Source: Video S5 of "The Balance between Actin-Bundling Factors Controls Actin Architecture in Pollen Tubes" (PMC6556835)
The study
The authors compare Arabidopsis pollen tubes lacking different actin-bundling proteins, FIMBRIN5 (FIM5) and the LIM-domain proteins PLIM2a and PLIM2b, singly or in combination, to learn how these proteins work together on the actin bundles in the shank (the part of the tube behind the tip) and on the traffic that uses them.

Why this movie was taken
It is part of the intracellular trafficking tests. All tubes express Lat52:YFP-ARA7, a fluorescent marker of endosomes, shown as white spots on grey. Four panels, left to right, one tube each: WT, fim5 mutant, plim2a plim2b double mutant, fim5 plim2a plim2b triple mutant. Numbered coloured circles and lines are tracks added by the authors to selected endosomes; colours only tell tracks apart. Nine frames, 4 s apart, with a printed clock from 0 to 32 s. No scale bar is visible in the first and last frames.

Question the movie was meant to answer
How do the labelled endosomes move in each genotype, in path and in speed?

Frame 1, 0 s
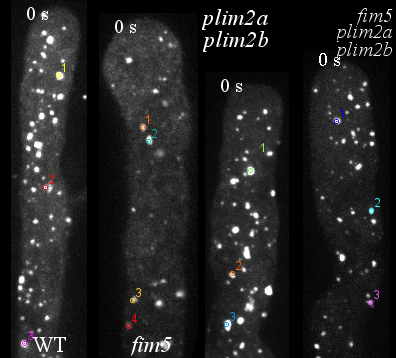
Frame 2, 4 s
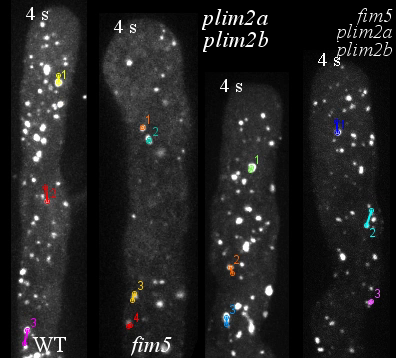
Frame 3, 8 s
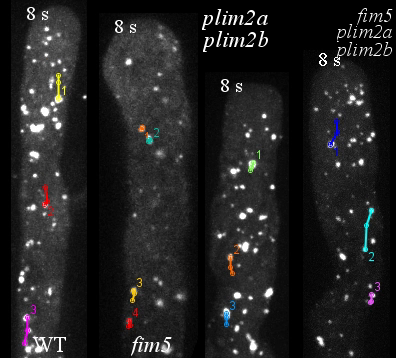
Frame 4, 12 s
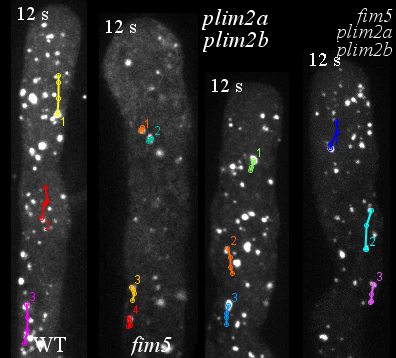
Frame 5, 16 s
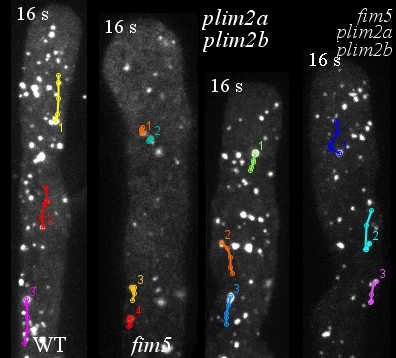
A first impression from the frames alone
Endosomes travel farther in the triple mutant than in fim5 alone. The fim5 endosomes jiggle or creep near their starting sites for 32 s, while triple-mutant endosomes 1 and 2 make steps comparable with WT. If loss of FIM5 simply weakened the tracks, also removing PLIM2a and PLIM2b should not restore movement. PLIM2 bundling without FIM5 might hold filaments in a tangled or tethering network that blocks transport, so that removing it frees cargo on poorly aligned filaments. This is inferred, since actin was not imaged and there is one tube per genotype.

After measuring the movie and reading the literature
Removing more bundlers frees stalled endosomes in fim5
Endosomes nearly stall in a pollen tube lacking one actin-bundling protein and move again when two more bundlers are also removed, a rescue that the source paper itself reports and plots across many tubes.

The observation is real in this movie, which holds one tube per genotype. Three of three tracked endosomes in the triple mutant range farther (40-58 px) than four of four in fim5 (4-22 px). In net displacement only two of three do, since triple endosome 2 runs about 40 px out and returns. These few tracks alone are not significant (p = 0.057 and 0.23). The authors chose them, so I measured the untracked spots too. Among the 8 to 20 brightest spots per frame, 57-70% in fim5 are still in place after 4 s beyond chance, against 33-36% in the triple and 21-25% in WT. Image correlation separates fim5 from the triple in 8 of 8 frame pairs, in tip and base halves, and survives dimming the triple to mimic the faint fim5 panel. A looser spot count shows no difference at 12 s. The triple resembles the plim2a plim2b double rather than WT, so rescue is partial.

The mechanism cannot be tested here, because actin was not imaged with endosomes. The reader proposed that PLIM2 bundling without FIM5 makes a tangled or tethering network. The tangle has support: actin is disordered in the one fim5 movie and aligned in the three others, and the paper finds fim5 bundles more convoluted and faster-changing, with rescue in the triple (Fig. 3B,C). The reader's poorly aligned filaments are also partly right: the paper's larger sample gives mean bundle angles of 24.6 degrees in fim5, 19.6 in the triple, 14.5 in the double and 10.8 in WT (Fig. 2C). Velocity recovers more fully than alignment, so steadier bundles or better myosin performance may matter as well as direction. Tethering has no test.

All of this is known. The source paper has a section on this rescue and plots it: about 0.17 um/s in fim5, 0.40 in the triple, not different from the double, and 0.61 in WT, from more than 80 endosomes per genotype in more than 10 tubes. That answers the single-tube worry. Its model is that PLIM2s occupy sites that FIM5 normally holds and form disorganised bundles, backed by competition in vitro and by PLIM2a on the disorganised bundles. PLIM2 transcripts rise in fim5 but tagged protein does not, favouring replacement over excess. The authors also raise myosin tuning, still open.

The observation is confirmed and in print with its likely cause. Only the choice between poor tracks, altered motor performance and tethering remains, and that is a question rather than a finding.

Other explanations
1. Bundler identity on the filament changes myosin performance, separate from layout: raised by the authors, untested; incomplete angle rescue makes it more plausible; about 35% as a real contributor. 2. PLIM2 network tethers or cages endosomes: no direct test; long-lived stationary fim5 spots fit it, but poor tracks predict the same; about 12% as main cause. 3. This fim5 tube was sick or arrested: some spots still move and Fig. 4E repeats the result in more than 10 tubes; about 7% as the whole explanation; general health may contribute because germination and growth are also rescued (Fig. 1C-E). 4. Authors' choice of tracks or dim fim5 panel: does not explain it; untracked, equal-number and dimmed-panel tests agree. 5. PLIM2 overproduction in fim5: transcripts rise (Fig. 1A), tagged protein does not. Contributions overlap and do not sum to 100.

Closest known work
PMC6556835 (source, opened): same result with numbers and nearly the same mechanism, disorganised bundles partly due to PLIM2 gain of function. It does not invoke tethering in the passages read. PMC4892729 (opened, passages): fim5 actin more convoluted, and slower cytoplasmic streaming attributed to earlier work; no PLIM2 removal in the passages read. PMC6321563 (review, opened, passages): FIM5 and PLIM2 as pollen bundlers; no rescue by combined loss in the passages read. Wu et al. 2010 not opened. Left as new: nothing in the observation; only the untested tethering idea.

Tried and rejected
Nearest-neighbour linking of all spots: weak separation, mislinks in crowded panels and picks up noise in dim fim5. Per-step and path lengths from the drawn tracks: noisy; only net and extent kept. Whole-panel frame difference: confounded by brightness. Lag-10 s correlation of actin movies: dominated by tube outline (fim5 0.94, WT 0.95), does not show the writhing that the paper measures. My first-draft claim that triple actin is simply straight and contradicts the reader: withdrawn after viewing Fig. 2C.

